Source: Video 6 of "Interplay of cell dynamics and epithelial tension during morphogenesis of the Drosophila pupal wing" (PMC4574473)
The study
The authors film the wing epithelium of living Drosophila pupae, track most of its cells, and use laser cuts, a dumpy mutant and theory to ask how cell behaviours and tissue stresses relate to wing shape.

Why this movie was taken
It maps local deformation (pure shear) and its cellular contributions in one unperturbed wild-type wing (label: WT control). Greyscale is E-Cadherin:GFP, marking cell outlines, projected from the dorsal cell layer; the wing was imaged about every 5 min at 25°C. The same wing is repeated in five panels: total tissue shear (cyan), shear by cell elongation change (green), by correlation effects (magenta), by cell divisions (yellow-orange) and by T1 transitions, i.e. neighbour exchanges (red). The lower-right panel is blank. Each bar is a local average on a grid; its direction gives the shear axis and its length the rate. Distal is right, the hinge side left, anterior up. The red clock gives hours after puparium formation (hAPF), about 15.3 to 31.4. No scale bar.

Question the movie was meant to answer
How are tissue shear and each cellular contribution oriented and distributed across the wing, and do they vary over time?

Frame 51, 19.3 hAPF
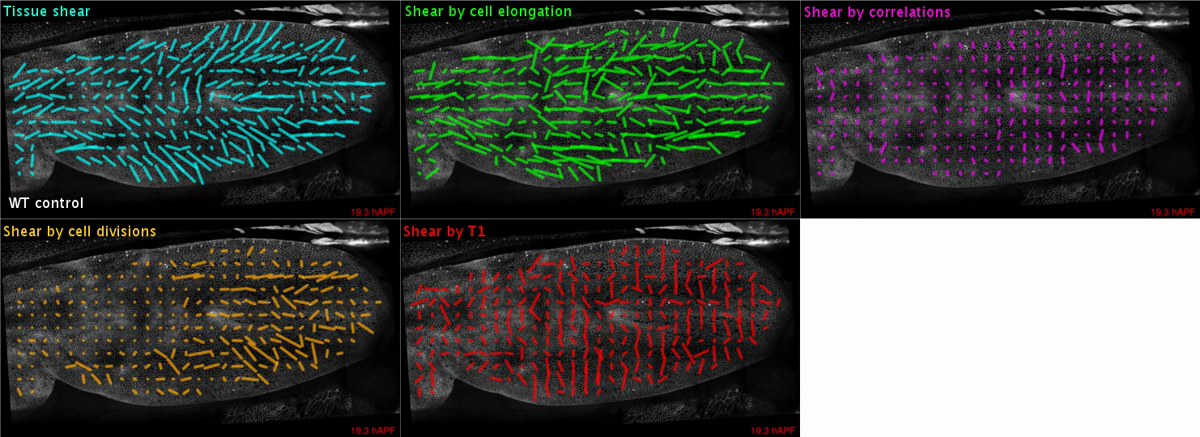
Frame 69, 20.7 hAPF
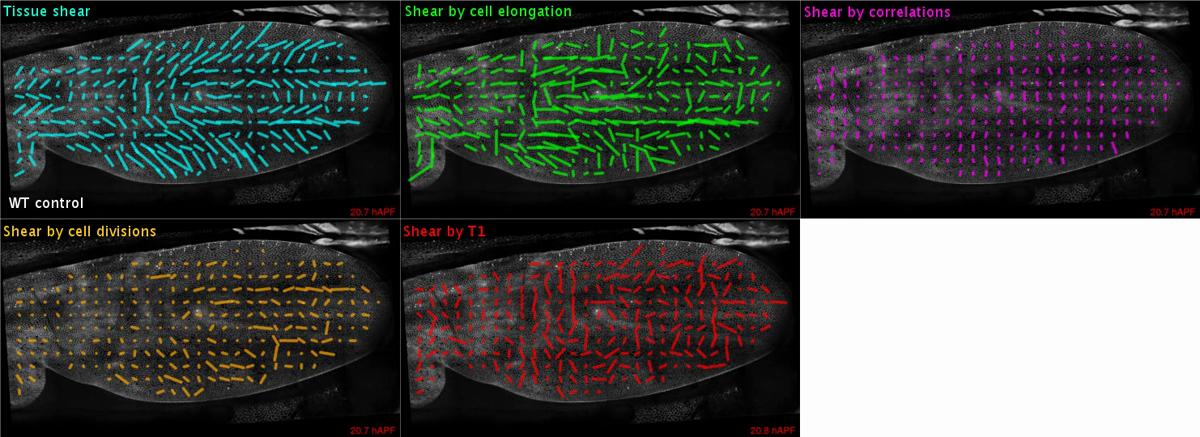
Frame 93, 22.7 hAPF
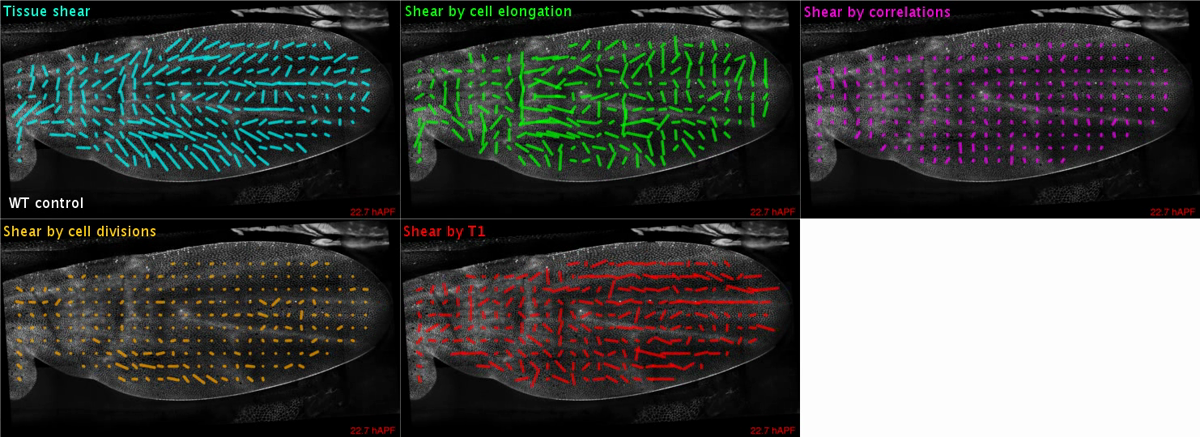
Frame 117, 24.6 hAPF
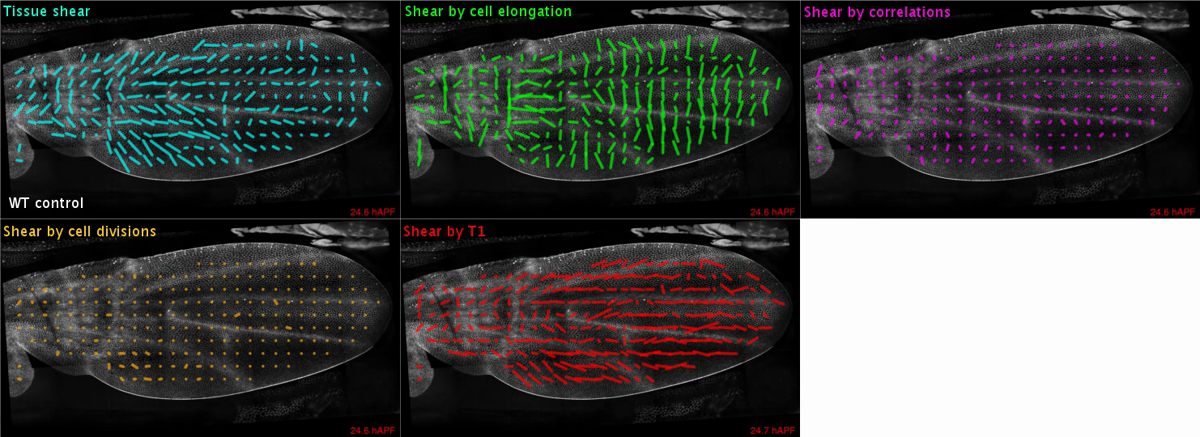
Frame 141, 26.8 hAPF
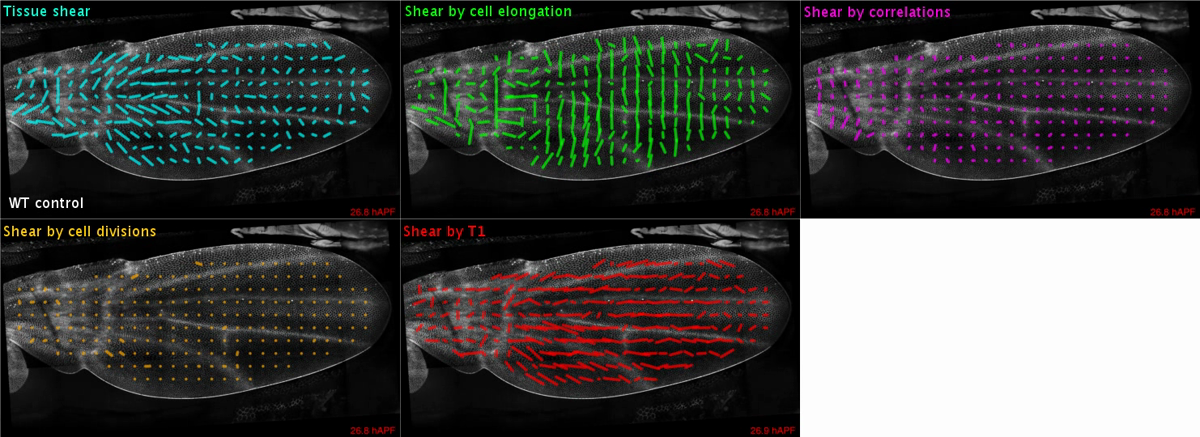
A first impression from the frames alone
Neighbouring cells change shape in opposite directions across a sharp, long-lived border. Seen: from about frame 60 a column about one grid box wide shows transverse elongation change, while cells just distal to it stretch lengthwise. This sign flip persists for hours as the border moves hingeward. A dark stripe in the E-Cadherin signal is visible near the same place in earlier frames, from roughly frame 28. Inference: the stripe may mark a tissue domain or shallow fold that localises contraction, so the border could be a material boundary rather than the edge of a smooth gradient. The blade cells beside it stretch longest, as expected if they carry the hinge's pull directly.

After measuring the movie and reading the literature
Sharp hinge-blade border partly reflects drifting cell-shape stripes
In the one wild-type wing tested, the map's sharp border between shortening and stretching cells is really on screen, but much of it probably appears because stripes of differently shaped cells drift through a fixed measuring grid, while cells just beyond the border barely change shape.

Three limits come first. The Appendix defining the local maps was not readable, the decisive test was run in one wing, and no z-stack was available.

Where the contracting hinge meets the blade, the cell-elongation map shows a column apparently shortening lengthwise beside a column stretching lengthwise. This is seen: at least half the rows flip in 27 of 29 sampled frames between 80 and 165, and the border moves hingeward. It begins weakly near frame 56, and its step (29 px) is only slightly larger than steps elsewhere (24 px). The dumpy map shows it too, in 14 of 16 sampled frames.

Are neighbouring cells really doing opposite things? I segmented cells in the high-resolution movie of what appears to be the same wing and followed the tissue. A material line placed on the border stays within about one grid box of it, so the border travels with roughly the same cells. They form a strip of small, bright, weakly elongated cells, with more elongated cells on both sides. In tissue coordinates these stripes hardly change over the hours measured.

The maps average on a fixed grid (Figure 5 legend). Stripes drifting through fixed boxes would register as shortening and stretching even if no cell changed. In 6 of 6 time windows the bars match change at fixed positions better than change following the tissue (pooled r 0.72 against 0.49), and the advective part carries weight in a regression (348, CI 245-456; a tissue-following map predicts zero). Cells just distal to the border lie under long stretch bars for four hours but gain only 0.012 +/- 0.009, where the bars imply roughly 0.13-0.3.

Evidence against this reading: the material coefficient is also clearly non-zero (477), the proximal cells' real loss (-0.035) matches their bars, predicted swings proximal to the border are missing, and far distal cells gain elongation under slightly negative bars. I therefore put advection as the main cause of the sharpness at about 75%. A gentler real trend remains, from loss proximally to gain of 0.04-0.06 further out; cells beside the border do not gain most. A fold is unlikely but not excluded.

The text read does not discuss the flip that Figure 5 plots. TissueMiner, the nearest other paper opened, separates static grids from co-moving regions without describing this border in the passages read. What is left is a caution about reading local bars near steep cell-shape gradients, and a modest lead on a strip of small cells whose cause is untested. Recomputing the published tracks in co-moving regions would decide it.

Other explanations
(a) True opposite shape change of adjacent cells as the main cause, about 17%: for, the proximal decrease is real and matches its bars (-5.5 px for 4.1 h implies about -0.05; measured -0.035), and total shear also changes axis near the border; against, the adjacent distal cells gain about 10-25 times less than their bars imply. (b) A fold or projection error, about 5%: against, cells are resolved across the strip and the cell-size strip moves with the tissue; the z-stack needed to exclude it was not available. (c) Grid noise, about 3%: the step is only slightly above steps elsewhere in wild type, but it persists in 27 of 29 frames, moves hingeward and recurs in dumpy. (d) Cells beside the border stretch most because they carry the hinge's pull: not supported in this wing; gain is larger at 440-500 and 570-640 than at 395-440. No stress was measured.

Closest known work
Nearest: PMC4574473 (source, opened in passages): same wing maps; plots the flip without discussing it in the text read. PMC4946903 TissueMiner (opened, passages): maps cell area and elongation, reports small cells in proximal hinge and veins, and distinguishes regions moving with the tissue from static grid squares; the passages read do not mention this border or an advection effect on it. Left as new: only the test of bars against tissue-following cell shape at this border, in one wing. PMC7617321 (opened, passages): hinge contraction against Ft-Ds, imaged distal to the anterior cross-vein, no border. PMC10843330 and PMC11806038 were seen in search only.

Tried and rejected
First bar script and first PIV run returned nothing; rewritten. A coarse watershed over-split cells, stopped at frame 100, and suggested falling elongation just distal to the border, unlike the finer segmentation; it was replaced by upsampled h-minima watershed checked by eye, which stopped at frame 155. PIV under-tracked one sensory spot (155 of 168 px, 77 of 83 px), so velocities were scaled by 1.08 from that single spot. Early window (50-68): bars against material change r=-0.60. Bars lack predicted proximal swings (for example fixed-grid +33 at x=287, bars -4, window 104-122). The px scale in the accounting comes from the same data; a rough scale from the distal region gives the lower end of the implied gain. Bootstrap intervals treat neighbouring boxes as independent and are probably too narrow. Not run: advection test in dumpy, finer grid, co-moving recomputation from the published tracks, z-stack, myosin and fate markers, laser cuts.

